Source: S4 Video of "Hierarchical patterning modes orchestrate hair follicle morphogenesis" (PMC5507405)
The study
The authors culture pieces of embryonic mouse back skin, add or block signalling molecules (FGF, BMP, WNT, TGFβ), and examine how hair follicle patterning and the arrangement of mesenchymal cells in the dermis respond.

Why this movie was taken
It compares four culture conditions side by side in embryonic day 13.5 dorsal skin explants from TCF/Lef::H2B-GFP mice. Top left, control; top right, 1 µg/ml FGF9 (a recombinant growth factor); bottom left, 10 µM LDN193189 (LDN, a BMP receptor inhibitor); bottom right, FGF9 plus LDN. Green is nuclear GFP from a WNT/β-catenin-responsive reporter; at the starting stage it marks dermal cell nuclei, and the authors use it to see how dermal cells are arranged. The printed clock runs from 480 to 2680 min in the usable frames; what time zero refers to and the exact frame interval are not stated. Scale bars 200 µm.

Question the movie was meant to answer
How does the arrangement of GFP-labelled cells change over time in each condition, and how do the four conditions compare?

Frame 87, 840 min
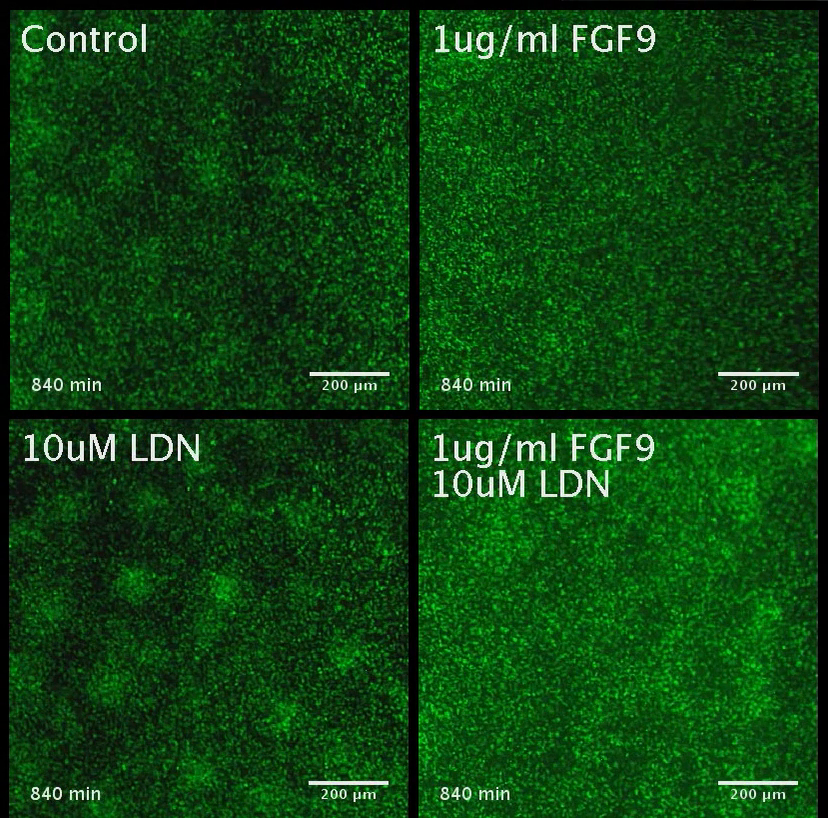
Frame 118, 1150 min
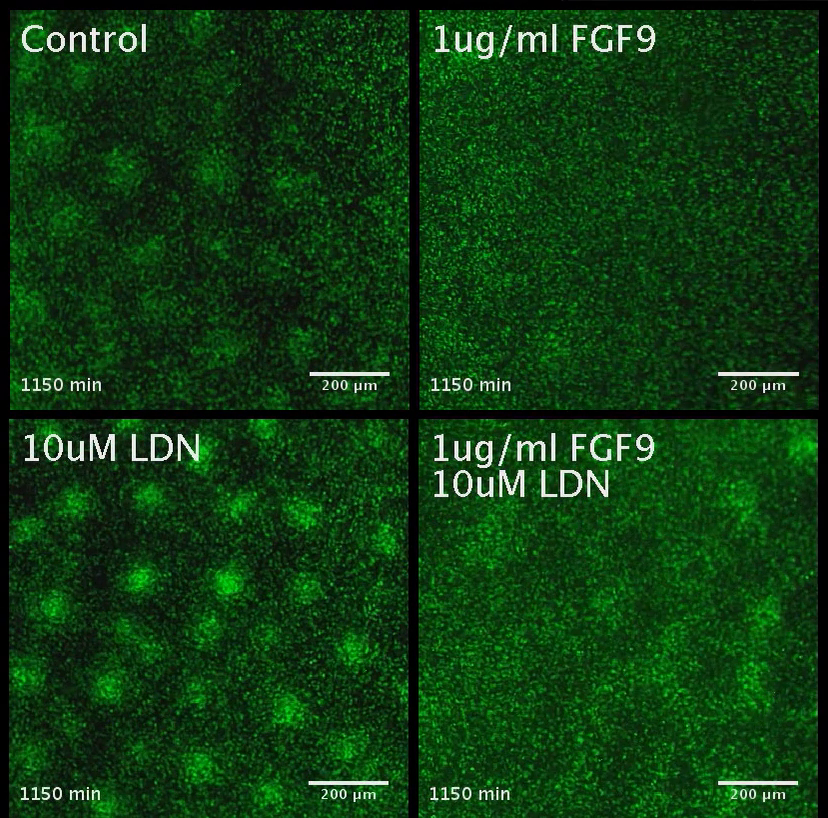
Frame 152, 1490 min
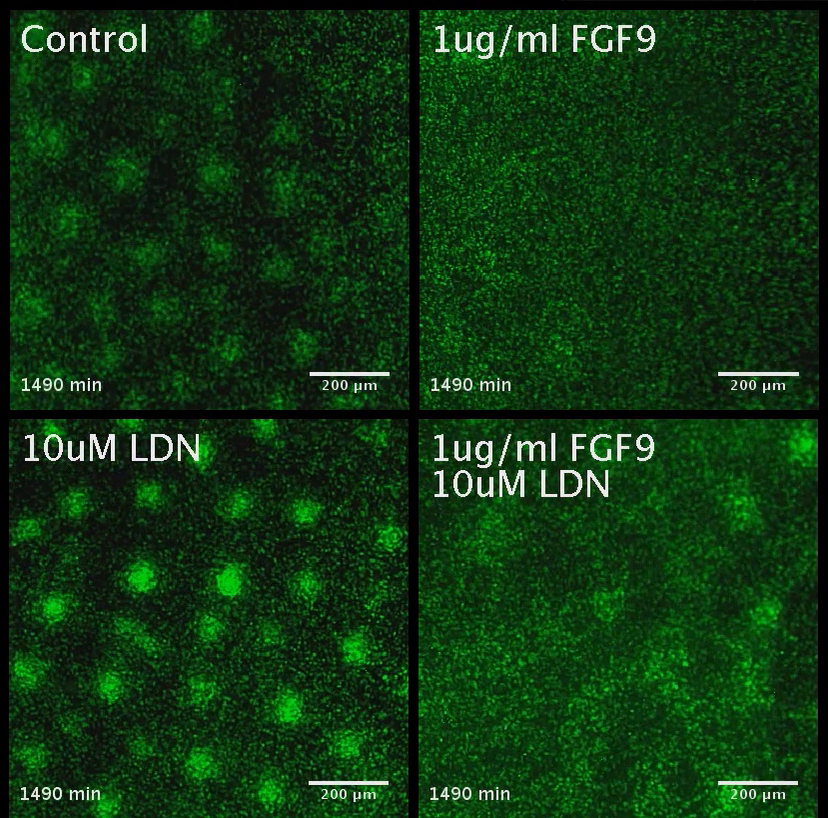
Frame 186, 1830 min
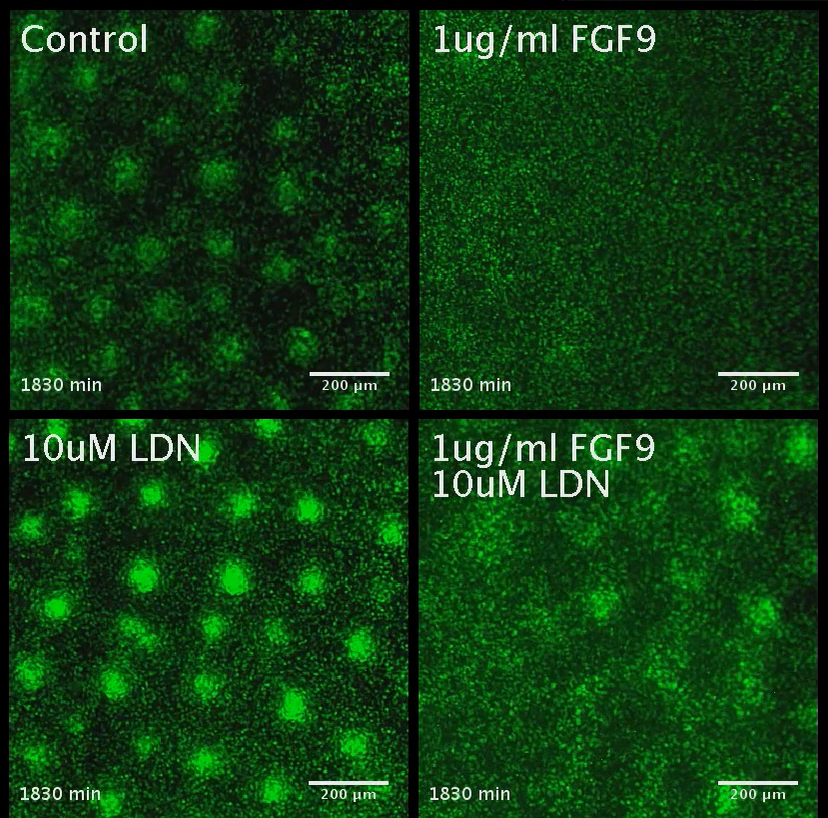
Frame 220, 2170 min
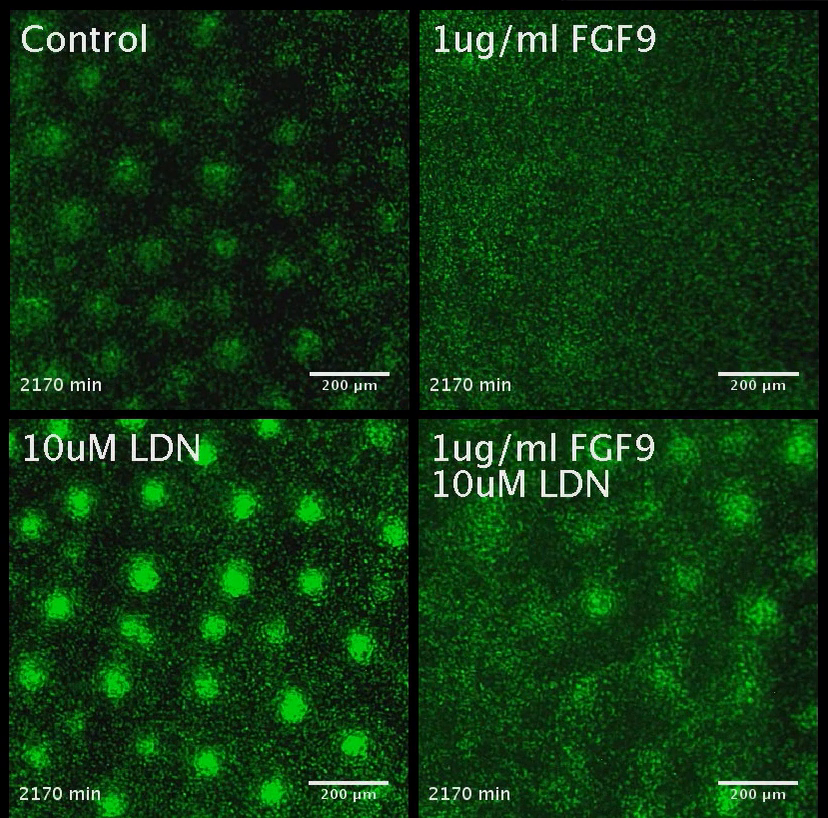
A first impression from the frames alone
Dermal cells form spaced aggregates although FGF is supplied everywhere, but only when BMP receptors are blocked. Seen: FGF9 alone stays a near-uniform carpet to 2680 min. FGF9 plus LDN develops broad crowding from about 650-730 min, which resolves into discrete aggregates; the main neighbours are about 205-230 µm apart by 2170 min. Known: placode FGFs attract dermal cells, so uniform FGF should mask that local guidance. Inference: the dermis may have its own clustering tendency, which BMP receptor signalling restrains and excess FGF does not supply in patterned form. TGFβ is a candidate attractant, but it is not shown. Placodes are not visible, and there is one explant per condition in this movie.

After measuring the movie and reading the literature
Dermal cells self-cluster with excess FGF, BMP blocked
In embryonic mouse skin bathed evenly in a growth factor (FGF9), cells of the deep layer stay spread out, but when BMP receptors are also blocked they gather slowly into separate clumps; this is the main published result of the paper the movie comes from.

Limits first. The movie has one explant per condition and no placode or TGFβ marker, so it cannot by itself show that the epithelium is uninvolved or what attracts the cells. Even spacing is demonstrated only for the strongest aggregates.

Embryonic dermal cells normally gather beneath epidermal placodes, which release FGF. If FGF is supplied everywhere, that local cue should be swamped. The movie asks what the dermis then does with and without BMP receptor signalling.

The main observation holds. Condensate-scale contrast, normalised to local brightness, rises 1.3-fold in the one FGF9-alone explant and 3.5-fold in the one FGF9 plus LDN explant. The latter starts at about 680 min, the same as LDN alone, but is half complete only at 1580 min, against 1160 min in LDN and 1280 min in control. FGF9 alone is not wholly flat: one clear late focus and a weaker one appear.

Spacing needed a stricter test. Random points were too lenient a null, since faint FGF9-alone peaks also passed. Against filtered noise, the ten strongest FGF9 plus LDN aggregates are evenly spaced (p≤0.007), about 200 µm apart, but no wider than noise peaks. The strongest 15-18 are wider than noise (p≤0.047) but not significantly regular. Control and LDN arrays are clearly regular in most tests.

The clustering repeats in the only other movie of this condition, S5, where nuclei visibly crowd; contrast more than doubles, then falls somewhat after 30 h. In S3 a local FGF9 bead gathers cells, supporting the premise.

The interpretation is sound but it is the paper's headline. The abstract describes latent dermal self-organisation under high FGF and low BMP, and the Results cite this video for it. Figure 4 shows no placode markers, with SOX2 and BMP4 marking the aggregates; S8 Figure repeats the absence of Dkk4. Figure 3 shows BMP4 eroding condensates, and about two condensates per mm² with FGF alone, which accounts for the late focus. Figure 6 contains the TGFβ tests the reader proposed. Figures 5, 8 and S7 give movement, model and slower timing. A 2021 review repeats the result.

Still inferred: that TGFβ-guided chemotaxis, rather than another short-range attraction, makes the clumps, and that isolated dermis would behave the same. I found no epithelium-free culture in the parts I read. The finding is real, correctly read and already published in its source.

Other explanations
1. A hidden epithelial prepattern survives under FGF9+LDN. For: the epithelium is still attached. Against: placode markers and epidermal reporter are undetectable, and edge behaviour differs from normal. About 6 %.
2. Brightening of the WNT reporter rather than cell gathering. For: at this magnification only intensity is measured. Against: nuclei visibly crowd in S5; the authors' tracking, velocimetry and propidium iodide staining show movement and density change. About 3 %.
3. Bleaching, focus or display artefact. Against: contrast is background-normalised and the FGF9-alone panel stays low on the same measure. The odd/even frame agreement in a check is weak evidence, since neighbouring frames share artefacts. About 1 %.
4. LDN merely shields ordinary follicles from FGF9 (a form of rival 1). For: onset equals LDN alone (680 min). Against: much slower completion and no placode markers.

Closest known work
PMC5507405 (opened; source paper): same explants, observation and inference, with placode, SOX2 and TGFβ tests already done. Nothing is left as new.
PMC8580425 (opened by search term; 2021 review): restates the FGF-high/BMP-low mesenchyme-only aggregates, slower dynamics and TGFβ dependence.
PMC6107334 (opened by search term): normal condensates form by directed migration under Fgf20 and cites the source; FGF9+LDN does not appear in the passages returned.
PMC5766247 (opened, first part only): primer linked from the source record; the part read is general theory.

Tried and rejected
Block-shuffle null for contrast: keeps large-scale structure and rises with pattern, so dropped. Hard-core random spacing null: too lenient, since FGF9-alone peaks also passed, so replaced by filtered noise. The claim that the whole FGF9+LDN array is regularly spaced: rejected beyond the strongest 10 aggregates. A hidden regular array in FGF9 alone: not found. One script returned nothing and was rerun.

